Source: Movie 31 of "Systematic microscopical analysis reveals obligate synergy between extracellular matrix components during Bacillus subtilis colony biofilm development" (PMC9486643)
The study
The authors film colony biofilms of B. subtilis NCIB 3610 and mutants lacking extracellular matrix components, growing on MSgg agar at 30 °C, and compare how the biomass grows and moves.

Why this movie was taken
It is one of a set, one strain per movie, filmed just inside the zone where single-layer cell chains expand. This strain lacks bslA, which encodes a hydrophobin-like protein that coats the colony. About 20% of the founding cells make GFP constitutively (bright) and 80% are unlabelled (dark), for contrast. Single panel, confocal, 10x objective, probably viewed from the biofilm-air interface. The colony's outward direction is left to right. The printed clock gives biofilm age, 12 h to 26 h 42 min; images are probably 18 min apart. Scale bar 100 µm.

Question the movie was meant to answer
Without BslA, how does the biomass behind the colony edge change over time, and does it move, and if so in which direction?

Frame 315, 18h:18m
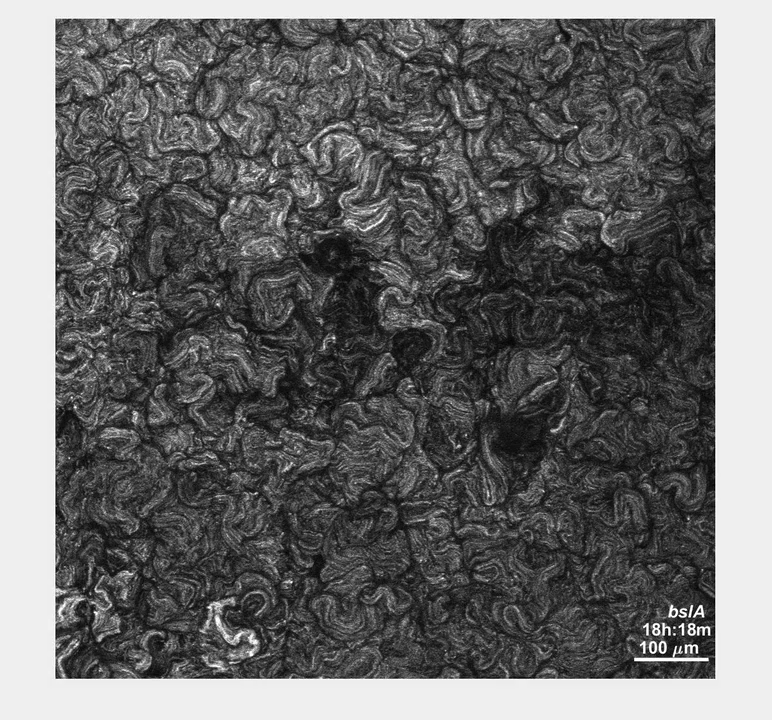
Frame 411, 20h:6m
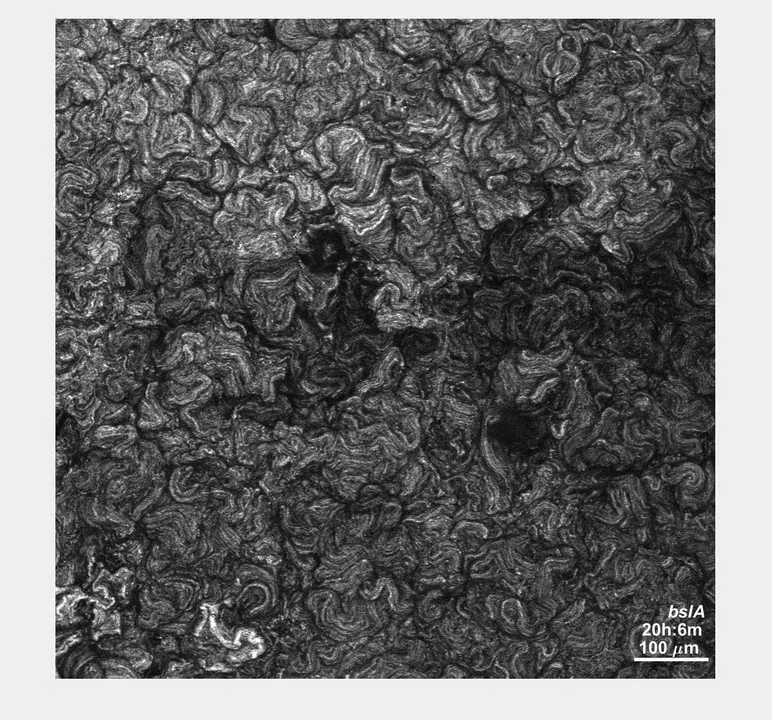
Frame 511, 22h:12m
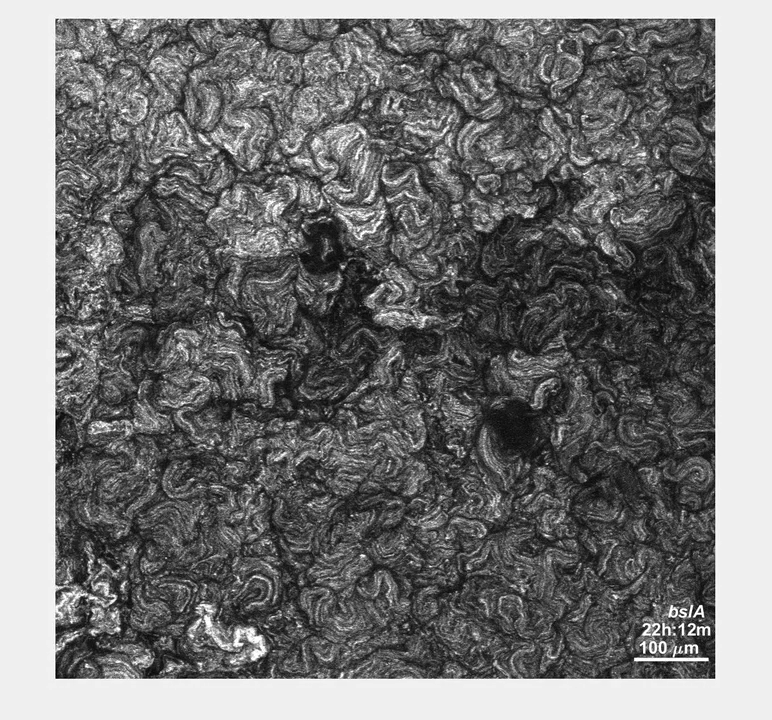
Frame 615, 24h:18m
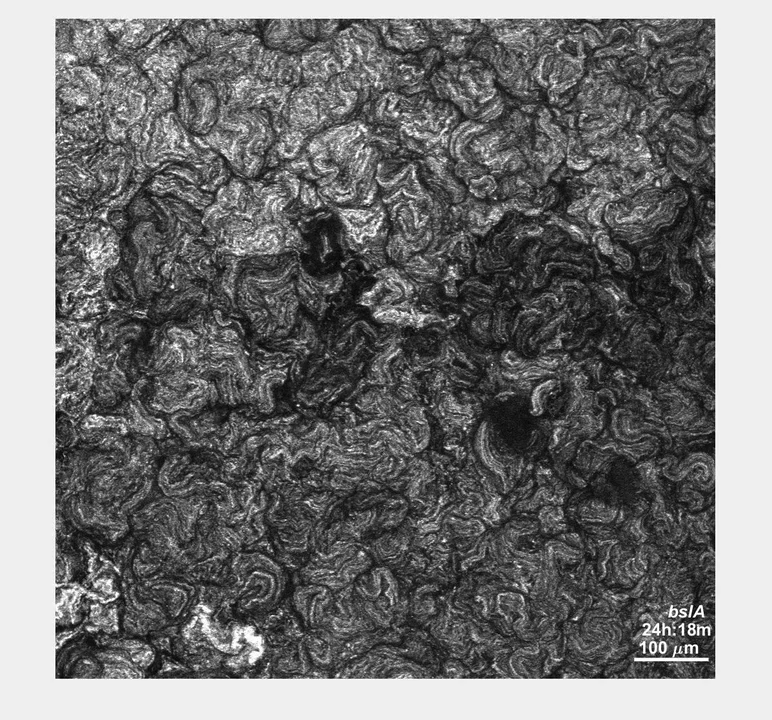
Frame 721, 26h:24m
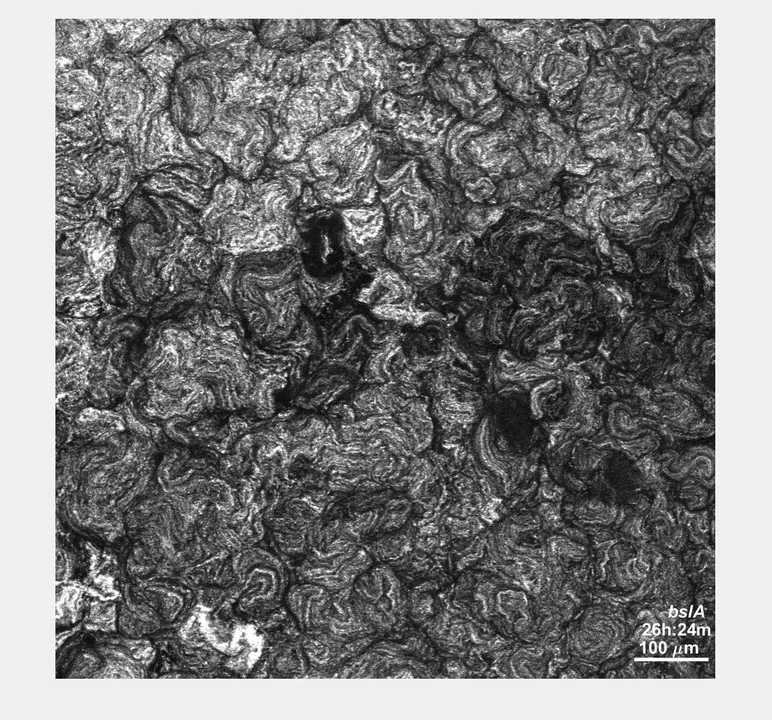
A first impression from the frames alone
A sharp labelled strand lengthens inside a smooth dark ring, so this patch is not simply out of focus. Seen: by about 17-18 h the dark patch contains a small labelled island. Between about 19 h 48 min and 22 h 30 min the island becomes a crisp strand, roughly twice as long and running mainly parallel to the colony edge. It then stays centred in a dark rim to the end, and the patch lengthens along the same axis. Inference: resolved threads at the centre argue against the whole patch being a depression below the focal plane. The better options are a pure unlabelled bundle wrapped around a labelled core, a vertical fold surfacing with its labelled core exposed, or a ridge surrounded by a trench. If the strand lengthens by growth, this is a rare isolated segment from which local elongation could be measured in packed biomass. Nothing in the background predicts a nested ring of this kind.

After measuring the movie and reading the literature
Glowing strand appears inside a dark biofilm patch
In one colony lacking the BslA coat protein, a dark patch of packed bacteria came to show a single glowing strand at its centre that roughly doubled in length as the patch itself was reshaped, and the movie cannot say how much of this is growth, stretching or hidden cells coming into view.

Stated first: no z-stack or second label was available, so movement in depth and the identity of the dark cells are untested, and everything rests on 1 event in 1 movie.

The colony lacks BslA; its chains, one fifth labelled at founding, pack into lobed folds behind the edge. The observation is real. A dark patch seen by about 15 h has no core; a dim spot appears at about 17.4 h and becomes a strand by about 21 h. Half-maximum length is 17.5 um at 19.8 h, 29.7 at 22.2 h, 33.7 at 23.4 h and 37.8 at 26.7 h. The patch also elongates, from 49 to 88 um, and narrows from 70 to 59 um.

The reader was right that the patch is not simply out of focus, but the paper settles it more directly: each image is a maximum projection of a z-stack. The ring is not blank: its faint texture correlates between images at 0.60-0.82 even 6 px inside its border, against 0.31-0.58 in another smooth dark patch. I infer sparsely labelled, sessile biomass.

Does the strand grow or come into view? I first favoured surfacing; further tests weakened that. The strand stays centred in the patch, so lengthening at one end of the image is no argument, and after 23.4 h strand and patch lengthen by similar amounts (8-12% and 14%). Fitting the interior texture between images gives cumulative log stretch of 0.23-0.27 from 19.8 to 23.4 h, less than the strand's 0.65 and near the patch's 0.34; the full-length window gives 0.55 but is inflated by the ends. Single fits are noisy. So real elongation explains perhaps a third to three quarters of the lengthening. Signal per unit length is level relative to the field until 22.8 h, so labelled material is added, by growth or emergence; stretching alone would dim it. The best account is mixed: a fold elongates, its labelled core elongates with it, and more label comes into view.

Rarity is not shown. None of 5 other movies showed a clear example by eye in sampled frames, including another bslA air view, but automated detectors flagged many candidates everywhere, and no wild-type air view was opened.

The source does not report the event in the text read, legends or Figs 1, 3, 5, 6 and 7. The nearest opened paper, PMC6533293, describes buckling and vertical lifting of chains. This is a modest new case of a known kind; the raw stacks at BioStudies S-BIAD474 could decide depth.

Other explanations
(1) Elongation of the strand, by growth or with growing tissue, as the main cause: about 30%. For: interior texture does stretch; signal per length is level, so labelled material is added; the strand stays centred. Against: interior stretch in the shorter windows is below the length increase and noisy; little net interior stretch after 23.4 h. Passive stretch of a fixed amount of label alone is disfavoured, because signal rises about as fast as length. (2) Pure surfacing or unroofing: about 10%. For: dim late onset and growing length fraction. Against: measured interior stretch. (3) Ridge in a trench or fluid pocket: about 8%. For: smooth ring; channels described for bslA at the agar side. Against: persistent ring texture; no core at first. (4) Focus or display artefact: about 2%. Images are maximum projections; 50 distinct images; at most 0.5% of field pixels near saturation.

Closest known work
Nearest: PMC6533293 (passages opened): growing B. subtilis chains buckle, form multilayered circles and lift vertically near -1/2 defects. Same: chain bundles leaving the plane under growth stress. Different: strain 168, SEM and simulation; the passages read do not describe a labelled strand in a dark ring. PMC4403855 (passages opened): bundles of aligned chains fold into loops at the colony edge; different place and no interior core. PMC9122948 (search abstract only): founder position sets strain patterns; larger scale. PMC9486643 (source, opened): 2D chains growing into 3D structures. Left as new: one described event in packed tissue lacking BslA.

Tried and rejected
My first reading, mainly surfacing, because lengthening was one-ended and stopped after 23.4 h: withdrawn. The strand stays centred in the patch, so one-endedness in image coordinates is not evidence, and from 23.4 h the strand lengthens 8-12% against 14% for the patch; landmark spacing (11 to 12 px) cannot separate these. Full-window stretch fit: contaminated by strand ends, replaced by shorter windows. Integrated signal with changing boxes: replaced. Uniqueness: bright-core/dark-ring score top-ranked at 4 of the 5 main frames scanned (all but 18.0 h), but other movies score as high or higher (1.8-3.6); a closed-ring detector found 17-27 candidates per main frame and 3-44 in other movies, so it is not specific. First ring correlation included edges. Neighbouring tissue windows gave no common vertical stretch (log -0.45 to 0.22, 19.8-23.4 h), so no surrounding strain reference is available. Scripts in checks returned nothing and were rerun faster.

